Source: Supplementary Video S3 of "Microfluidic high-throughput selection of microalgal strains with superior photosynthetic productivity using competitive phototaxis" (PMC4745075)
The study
The authors built a PDMS microfluidic channel to measure how the single-celled green alga Chlamydomonas reinhardtii swims in response to directional light, and compared this with photosynthetic measurements.

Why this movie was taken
It tests one wild-type strain (CC-125), kept on a 12 h light/12 h dark cycle, at different times of the cycle. Six panels, labelled Light 0, 3, 6 and 12 hr (top row, then bottom left) and Dark 6 and 12 hr (bottom middle and right). Labels give time in the cycle, not movie time. Transmitted-light view, no fluorescent marker. Each panel shows part of the channel near the outlet, where the observation zone is 100 µm wide, 300 µm long and 50 µm high. In the general protocol, dark-adapted cells are gathered in the inlet chamber, then a green LED (70 µmol photons m-2 s-1) is lit at the inlet end and arrivals are recorded for 30 min. All panels were recorded over the same period. No clock or scale bar; playback speed not stated.

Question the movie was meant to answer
Does the response of the cells to directional light depend on the time in the light/dark cycle, and if so, how?

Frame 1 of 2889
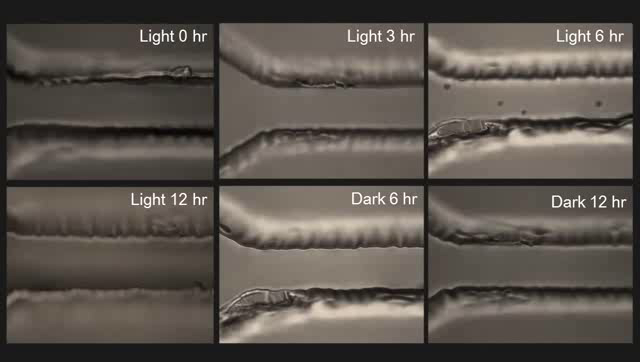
Each Chlamydomonas cell is a biflagellate alga roughly 10 µm across that carries its own light detector and motor. From other work, it rotates as it swims, so its eyespot scans the surroundings. The eyespot's pigment layers shade or reflect light onto channelrhodopsins in the overlying membrane, and the resulting currents, including Ca2+ entry, shift the balance between the two flagella and steer the cell toward or away from the source. The sign of the turn depends on light intensity, redox state and photosynthetic activity.

Here the lamp is at the inlet, where the cells were gathered, so cells that travel to this outlet region have moved away from the light. Directed arrivals would therefore report negative phototaxis, although random swimming could also bring some cells here. The six panels ask whether one strain's response changes with its position in the light/dark cycle.

At the start, the channel holds almost no cells. Only the Light 6 hr sample shows clear ones, four small, dark, separate bodies in the lumen; the other five lumens look empty, and the dark oval at the Dark 6 hr wall could be a cell or a wall defect. Those four may be early arrivals or strays, since a single frame shows neither heading nor speed.

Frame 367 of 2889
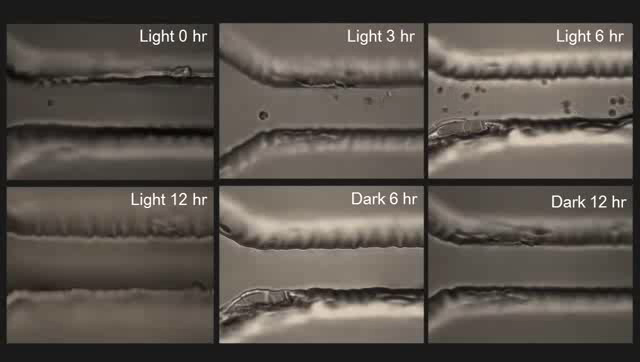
Mid-day cells now supply most of the traffic through the outlet region, and cells in every active channel are heading away from the lamp, which points to negative phototaxis that varies over the light/dark cycle. Successive positions line up as steady paths from the narrow channel toward the mouth, and hardly any run the other way. The Light 6 hr sample rises unevenly from four cells to about a dozen, dipping between groups. Light 12 hr cells pass in ones and twos from the beginning. Light 0 hr has only two clear swimmers, both late, but they are among the fastest, which argues that its low count is not simply weak motility.

The first Light 3 hr cell swims in briskly, slows near the mouth by about frame 100 and then lingers there while others pass, so it should not be counted as a repeated arrival. A swimmer stopping among moving neighbours also makes bulk flow a poor explanation for the traffic.

No swimmers enter either dark-phase channel; the Dark 6 hr oval stays fixed in the wall. Probably, clock control or photosynthetic state biases daytime cells away from the light; in other work on this alga, phototactic accumulation is fastest in mid subjective day and slowest in mid subjective night (PMC12664618). Different inlet cell numbers could also explain the ranking, and flagella shortened for night-time division (PMC7077844) could contribute at Dark 6 hr.

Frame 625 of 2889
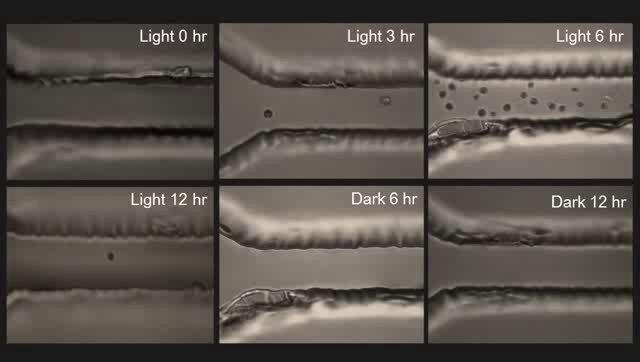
Light 6 hr cells still dominate, and their traffic swells again: numbers fall from about a dozen to roughly half that, then climb to nearly twenty. They keep travelling toward the mouth, each taking only about 45 frames to cross the view, so the rise means more arrivals rather than slower transit. A sustained bias away from the lamp in many cells, probably with cells leaving the inlet in loose bursts, would produce this. One Light 6 hr cell stays at the channel wall through most of the interval while its neighbours pass.

The Light 3 hr cell that swam in earlier stays near the channel mouth, shifting by less than its own diameter, while others come and go. Having swum there, it has probably caught the wall with its flagella or stopped beating; flagella bind and glide on surfaces in other work (PMC3679542). After an early group, few other Light 3 hr cells are present until a slow, refractile one enters late.

Light 12 hr cells pass one or two at a time, at about the earlier rate, and Light 0 hr supplies two separate fast swimmers. Both dark-phase channels remain without swimmers. This supports a mid-day peak; because Light 0 hr cells swim well but rarely arrive, their bias or their number at the inlet matters more than their speed.

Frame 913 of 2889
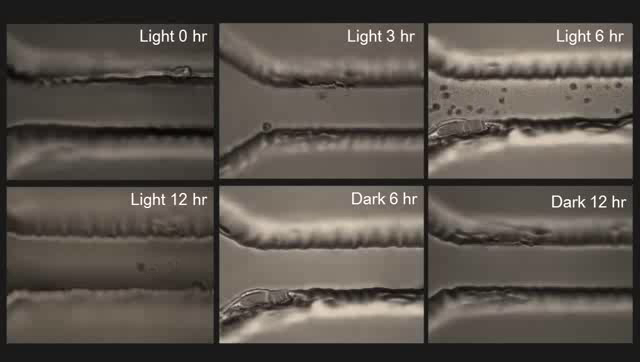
Mid-day cells keep a high throughput, and this sustained flow suggests that a large share of the Light 6 hr population is motile and reaching the outlet, rather than a few early fast swimmers. Their numbers stay near the high teens, dip to roughly a dozen, then recover, and their paths continue from the narrow channel toward the mouth.

One Light 12 hr cell behaves differently: it enters from the narrow channel, stops about halfway along the view, then turns and swims back toward the lamp. Such a reversal shows active steering that passive transport would not give, and the others still pass outward singly or in pairs. It may be a brief switch of phototactic sign, a photoshock-like stop or a random turn.

Light 3 hr cells resume passing in ones to threes, and sometimes more. Their lingering companion moves more than its own diameter, across the channel to the mouth's corner, so weak swimming or flagellar gliding fits better than firm attachment.

Light 0 hr shows one or two faint visitors, and neither dark-phase channel has swimmers. The mid-day peak persists; the headings favour a phototactic bias, but the number of cells at the inlet is still unknown.

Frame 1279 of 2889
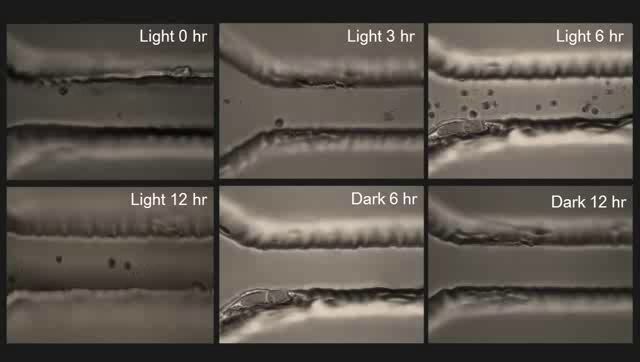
Daytime cells now reach the outlet from all four light-phase samples, which strengthens the day-night contrast but makes the light-phase differences more a matter of degree. Light 6 hr traffic holds in the mid to high teens, falls to about a dozen and only partly recovers, so it looks closer to a plateau than a continuing rise. Light 3 hr arrivals strengthen, briefly exceeding half a dozen, and Light 12 hr cells now sometimes come in threes or fours, though gaps remain. Light 0 hr cells appear repeatedly, mostly in ones to threes, and still cross faster than the others.

Late in the interval, one Light 0 hr cell enters from the mouth, swims about a third of the way along the view toward the lamp and stops, while another comes the usual way and slows in mid-channel. Cells can therefore swim toward the lamp here, so the usual outward direction is a bias rather than a rule.

The late Light 0 hr arrivals probably reflect a weaker bias or delayed exit from the inlet, since slow swimming is ruled out for them. Light 0 hr and Dark 12 hr may be nearly the same cycle time, yet Dark 12 hr stays empty, like Dark 6 hr; that difference could reflect light onset or loading.

The lingering Light 3 hr cell pauses at the mouth's corner, then moves about one diameter or more along the wall, which fits intermittent adhesion or gliding.

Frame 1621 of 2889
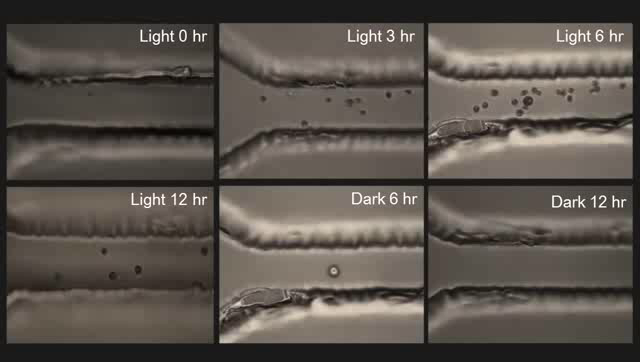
Light 3 hr cells now sustain a stream of arrivals instead of brief pulses: numbers climb from about four to a dozen or more near frame 1500, then settle near eight to ten. Light 6 hr traffic stays in the mid to high teens with rises to about twenty, still plateau-like. Light 12 hr cells surge to about nine, then ease to five or six, and Light 0 hr cells reach four or five before thinning to one or two. Photosynthetic or redox adjustment under the lamp may strengthen the bias with time, though Light 3 hr cells also cross more slowly than Light 6 hr cells, so crowding overstates their arrival rate.

Two slow, round, refractile bodies move in opposite directions. In the Light 0 hr channel one drifts from mid-channel back to the narrow end over about 200 frames, toward the lamp, while faster cells pass it outward; an intruder that had entered from the mouth turns and leaves. In the Dark 6 hr channel the first clear body moves from the narrow channel toward the mouth, slowing midway and then picking up. Each is probably a weakly swimming or drifting cell. Any drift is therefore slow and not always outward, so it cannot carry the fast daytime traffic.

Dark 12 hr stays empty. The lingering Light 3 hr cell leaves its wall site near frame 1545, supporting intermittent adhesion.

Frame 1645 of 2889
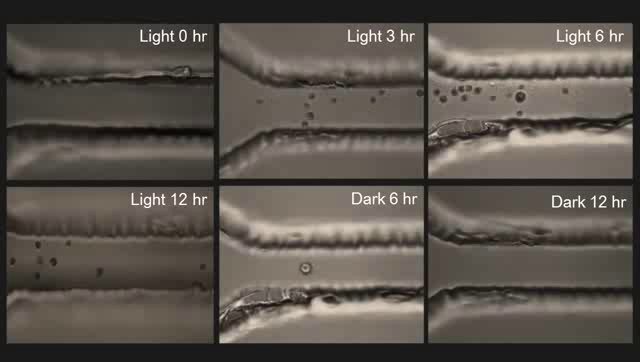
Light-phase cells are mostly swimming away from the lamp, and over this short interval many can be followed individually. In the Light 12 hr sample, several cells travel from the narrow channel toward the mouth while their number rises from about five to eight. Light 0 hr holds only one or two faint cells. The Light 6 hr group shifts toward the mouth, leaving the narrow end sparse. This agrees with the outward headings seen earlier and supports negative phototaxis, probably through eyespot-guided changes in flagellar beating.

In the Light 6 hr channel, smaller cells pass one large, dark body that barely moves, as Light 3 hr cells pass one at the wall. Bulk flow alone is therefore a poor explanation, unless both are stuck. The large body could be an enlarged, pre-division cell or a clump.

The Dark 6 hr body moves the same way at roughly a third of the speed of typical Light 12 hr cells, so weak swimming and drift both remain possible. Dark 12 hr stays empty.

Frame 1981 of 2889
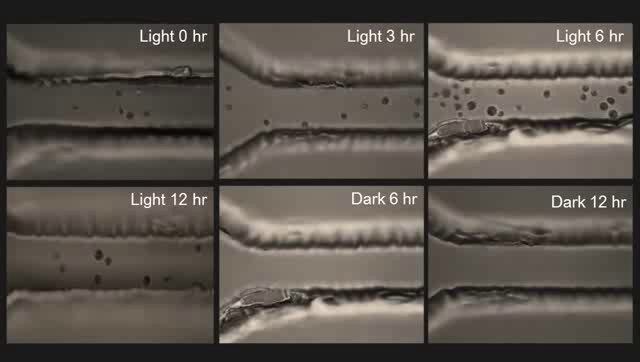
Light 0 hr cells join the daytime traffic more strongly at the end: after passing in ones to fours, they rise to about six. Their low early counts may therefore have partly reflected slow departure or a gradually developing response, not only insensitivity; continued dark-to-light adjustment of photosynthetic redox state is one possible cause. Light 3 hr cells mostly hold near seven to ten, with one pulse above a dozen. Light 6 hr cells rebuild to around twenty, while Light 12 hr cells drop to two, then recover to about eight, so their earlier surge was a pulse. One Light 12 hr cell pauses near the narrow end for tens of frames and then resumes its run to the mouth.

Several larger cells now travel among the Light 6 hr group, which fits daytime growth known from synchronized cultures. The large body described as barely moving picks up speed, reaches the mouth and leaves, so it was pausing rather than stuck.

The round Dark 6 hr body also exits by about frame 1711. A darker one then enters and crosses the whole view in about 120 frames, clearly faster than the first, which took about 210, though still about half the usual daytime pace. Night-phase arrival is thus rare rather than absent, and this second body looks more like a slow swimmer than drift; Dark 12 hr stays empty.

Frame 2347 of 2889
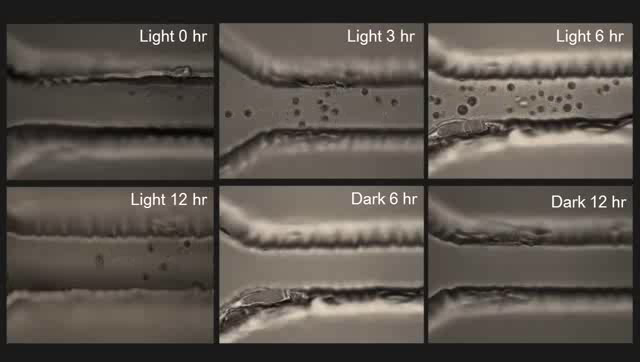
A burst of mid-day cells passes through: Light 6 hr numbers fluctuate in the high teens, then reach about thirty as a dense group, including several large cells, enters from the narrow channel and travels to the mouth within about 60 frames. Its members move together and loosen near the mouth, so they are swimming close to one another rather than sticking in a clump, probably after leaving the inlet together. Light 3 hr cells climb unevenly from about eight to about fifteen, so a strong response is not confined to mid-day, although two or three of them now stay at the walls. In other work, scavenging reactive oxygen species favours negative phototaxis (PMC8309459), so a more reduced state built by photosynthesis under the lamp could strengthen this bias.

Light 0 hr cells stay more numerous than before, mostly three to seven, before falling to about two. Light 12 hr cells fluctuate between about three and nine.

A third Dark 6 hr body crosses from the narrow channel to the mouth in about 60 frames, alternating between dark and bright as it goes. That is daytime swimming speed, so at least one night-phase cell can swim well and leave the lamp; what is missing is numbers, not always motility. Dark 12 hr stays empty, keeping the day-night contrast.

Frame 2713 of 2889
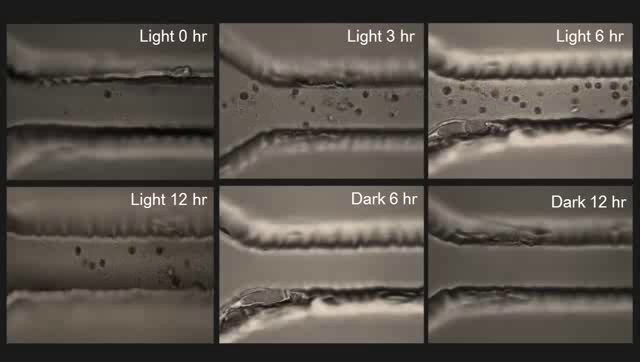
Light 3 hr cells have now nearly caught up with the mid-day cells in density, but not in flow. Light 3 hr numbers dip to about eight, then climb to the high teens, yet these cells swim at only about two-thirds the pace of Light 6 hr cells, and two or three remain parked at the walls or mouth for hundreds of frames. Light 6 hr cells disperse from their dense group to about ten, then rebuild to around twenty without slowing much, so their arrival rate probably remains higher. The Light 3 hr build-up probably reflects delayed departure or a gradually strengthening response, with slower transit adding to the crowd.

Light 12 hr cells arrive in waves: about ten near frame 2370, then almost none by 2540, then a compact new group of about ten. Such gaps suggest that cells leave the inlet in bursts rather than at a fixed rate. Light 0 hr cells continue at about three to six.

Both dark-phase channels stay empty. Prolonged lamp exposure has therefore not brought night cells here in daytime numbers, which fits a cycle-dependent state affecting light sensing, sign of response or the number of free swimmers, although the inlet cells are out of view.

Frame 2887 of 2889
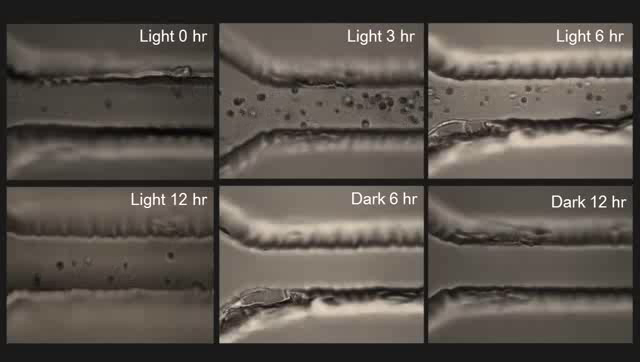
Light 3 hr cells are now more crowded than the mid-day cells: their numbers rise from the high teens to nearly thirty, packed most densely toward the narrow end. This is not clearly a higher arrival rate, because the cells in that crowd advance slowly, at least one sits at the wall, and Light 3 hr cells swim more slowly than Light 6 hr cells in general. A late burst from the inlet, perhaps from a strengthening bias, is likely, with slow transit packing it tighter; collisions in the narrow channel may add to the delay.

Light 6 hr cells hold near twenty and keep streaming outward, then thin to the mid-teens. The last ones look smaller and fainter, perhaps because larger cells passed first or these swim out of focus. Light 12 hr cells open the interval at their highest level, about a dozen, and ease to roughly six to ten, some lingering on the way. Light 0 hr cells pass in ones to fours, including a small group near frame 2850.

Both dark-phase channels end empty. The movie supports a cycle-dependent response: earliest and with the greatest flow at mid-day, building late at Light 3 hr. It still cannot separate the strength of light sensing from inlet numbers.

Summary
Chlamydomonas steers by adjusting its two flagella after its eyespot-shaded photoreceptors sense light direction. The lamp is at the inlet, and from the first frames nearly all fast cells in the four light-phase channels swim from the narrow channel toward the mouth, away from it, as negative phototaxis predicts. Time is given as frame number, since the movie has no clock; judged by typical swimming speed it probably covers minutes rather than the full 30 min.

Light 6 hr cells respond first: four are present at frame 1, about a dozen by 367 and nearly twenty by 625. They then fluctuate, with a dense burst of about thirty near 2310, and thin to the mid-teens by the end. Light 3 hr cells are few at first, reach a dozen or more near 1500 and nearly thirty by 2887, but swim at about two-thirds the Light 6 hr pace, and a few linger at walls. Light 12 hr cells arrive in waves of up to about a dozen. Light 0 hr cells start rare, later pass mostly in threes to sevens, and are among the fastest. Dark 6 hr yields three bodies: a slow one (1501–1711), a faster one (1826–1946) and one at daytime swimming speed (2066–2126). Dark 12 hr shows none.

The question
Yes for the traffic, partly for its cause. Arrival away from the light depends strongly on cycle time: it is earliest and probably greatest in flow at Light 6 hr, later at Light 3 hr, lower at Light 0 and 12 hr, and nearly absent in the dark phase. Frames 625 and 913 show the mid-day lead. At 2887 Light 3 hr is the more crowded, but its slower swimming means it need not deliver more cells. Light 0 hr cells arrive later than Light 12 hr cells, but their speed makes the two flows similar in the later movie. Steady outward paths, cells stopping or reversing among moving neighbours, and a slow body drifting back toward the lamp at Light 0 hr (about 1366–1545) all argue against bulk flow. In other work, phototactic accumulation is fastest in mid subjective day and slowest in mid subjective night (PMC12664618), which fits. The movie cannot say whether night cells fail to sense light, mostly stop swimming, reverse their response or were fewer at the inlet. With one recording per time point and no unlit control, neither replication nor clock control is established.

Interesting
1. Light 0 hr cells arrive and swim fast, but Dark 12 hr cells do not arrive, although these times may be nearly equivalent. Brief light exposure might switch on responsiveness, or loading may differ. Confidence is high in the contrast, low in the cause. Test: sample every few minutes across dawn, with and without light onset or the photosynthesis inhibitor DCMU, counting inlet cells.

2. Light 3 hr cells build up late and swim more slowly than Light 6 hr cells, so crowding and arrival rate give different rankings. Their bias may strengthen as photosynthetic redox state adjusts, or slow swimmers may simply take longer to arrive. Confidence is high in the delay, moderate in the speed difference, low in the mechanism. Test: count line crossings per minute and track speed from inlet to outlet while measuring chlorophyll fluorescence.

3. Rare night cells can move outward, one of them as fast as daytime cells, so the dark-phase silence is not complete loss of swimming. Most night cells may be dividing without flagella, or may not choose this direction. Confidence is high in the fast crossing, low in how typical it is. Test: image the inlet at Dark 6 hr, scoring flagella, division and heading with the lamp on and off.

